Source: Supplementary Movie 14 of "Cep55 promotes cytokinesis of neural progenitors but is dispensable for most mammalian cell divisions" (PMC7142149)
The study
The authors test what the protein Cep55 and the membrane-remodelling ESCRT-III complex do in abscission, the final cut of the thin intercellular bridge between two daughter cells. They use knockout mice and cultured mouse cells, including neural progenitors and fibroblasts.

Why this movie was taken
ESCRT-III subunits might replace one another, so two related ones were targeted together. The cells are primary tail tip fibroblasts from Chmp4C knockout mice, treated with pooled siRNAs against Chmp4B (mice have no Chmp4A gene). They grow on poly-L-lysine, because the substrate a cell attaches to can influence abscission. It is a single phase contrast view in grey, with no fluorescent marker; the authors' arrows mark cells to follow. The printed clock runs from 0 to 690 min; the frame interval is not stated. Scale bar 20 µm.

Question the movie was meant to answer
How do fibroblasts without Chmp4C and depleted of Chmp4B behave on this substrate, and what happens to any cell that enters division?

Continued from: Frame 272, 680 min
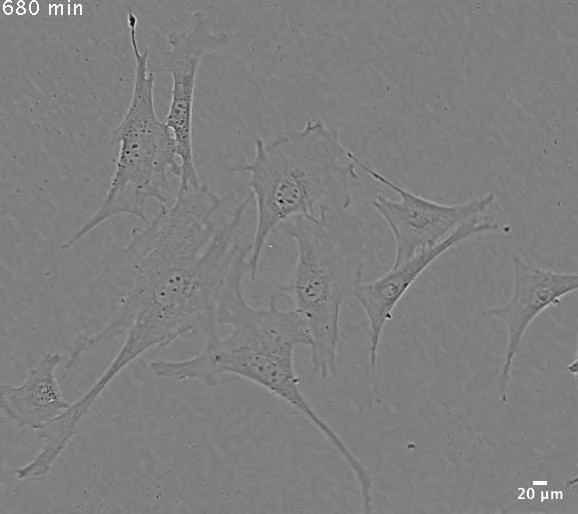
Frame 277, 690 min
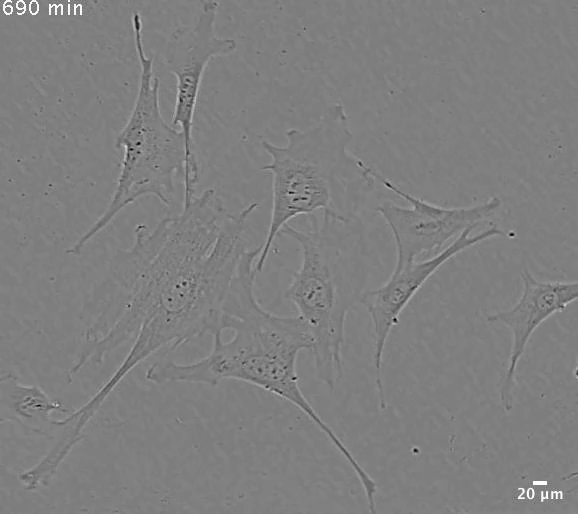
The third pair's daughters end the movie as separate, independently moving interphase cells. The upper daughter, the spindle beside the elongated neighbour, shifts its nucleus about 50 µm forward within 10 min, and its broad rear thins to a tail over the large flat neighbour. Rear contraction by myosin II probably pushes the cell body forward while the last adhesions hold. Its sister gives up its upper arm and narrows to a small ruffled body. As it recovered from a similar contraction near 630 min, repolarisation is likelier than damage, but nothing later can confirm this. One central fibroblast advances its lamella and nucleus away from its narrow tail.

No cell rounds up. All three divisions seen in these Chmp4-targeted cells furrowed without visible regression, and all the daughters parted and stayed motile. Chmp4 may therefore be dispensable for separation on this substrate, but residual Chmp4B, another cutting route or traction-driven rupture all still fit, since no cut at a midbody was resolved.

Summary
Primary fibroblasts migrate by extending actin-rich fronts, gripping the substrate and pulling in their tails. To divide, they probably loosen these adhesions, stiffen the cortex and constrict a myosin-driven furrow; in many mammalian cells Cep55 and ESCRT-III then help cut the remaining bridge. These Chmp4C-knockout, Chmp4B-targeted cells begin spread and in interphase (0 min). Three contract into compact bodies (60, 220, 570 min), show two chromatin-like masses with a furrow or waist (70, 230, 580 min) and give two flattening daughters within about 10 min. The first pair is apart by 100 min. The second shows a gap at 250 min, regains contact by 270 min, is joined by a narrow neck at 280 min and parts convincingly by 350–370 min. The third pulls out a dense strand at 600 min that is gone by 610 min. Daughters respread partly along retained adhesions and keep migrating. Elsewhere, cells shed, reuse and replace tails through 690 min. No furrow visibly regresses, and no cell clearly dies.

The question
The movie answers this partly. On poly-L-lysine, the targeted fibroblasts stay attached and motile, and all three that enter division furrow and yield separate daughters (70–100, 230–370 and 580–610 min). Separation therefore appears possible after this treatment, without obvious multinucleation or lasting harm within the observed period. It does not prove normal abscission: phase contrast resolves no midbody or membrane cut, and the second pair's renewed contact shows that a visible gap can mislead. Traction could have broken the bridges. In human fibroblasts lacking midbody proteins, pulling on fibronectin can rupture the bridge without ESCRT, whereas cells plated on poly-L-lysine from suspension neither spread nor separated (PMC5823655). Here the cells spread and migrate, so this coating has not removed traction. Remaining Chmp4B is not measured. In single examples from the same study, a control-siRNA fibroblast kept a visible bridge for about 70 min after furrowing (Supplementary Movie 11), a targeted cell for about 30 min (Movie 12), and Cep55-knockout cells on poly-L-lysine parted after 30–40 min (Movie 6), so early parting is not special to this movie. Another targeted cell's daughters merged again (Movie 13). Three divisions, with no control in view, cannot show whether timing or success rate changed.

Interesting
1. The second daughters rejoin at 270–290 min, with a narrow neck between them at 280 min, and part again by 350 min. A hidden bridge may have drawn them together, or motile sisters may simply have met. I am unsure; membrane and tubulin markers, with laser cutting of any bridge, would distinguish these.

2. Dividing cells keep processes while rounding, and daughters respread along them (60–80, 220–240 min). Adhesion memory could orient division and help load the bridge; in other cells, retraction fibres carry such a memory of interphase shape (PMC7614879). I am fairly confident of the alignment, less so of its cause. Micropatterns, integrin or paxillin imaging, and integrin blockade could test it; soft substrates could test the role of traction.

3. A dense dot sits at the tip of the second mother's process at 0 min, stays on the substrate when she withdraws and through her division, and holds its place until about 650 min. By 680 min, after one daughter has re-extended a process past it, it lies about 50 µm nearer that cell's body. It is therefore not a midbody from that division, but debris or an old cell scrap that the daughter probably captured and carried inward. Capture is likely, identity uncertain; a membrane marker would show whether it is engulfed, and substrate-bound beads would test whether re-extending tails collect such material generally.

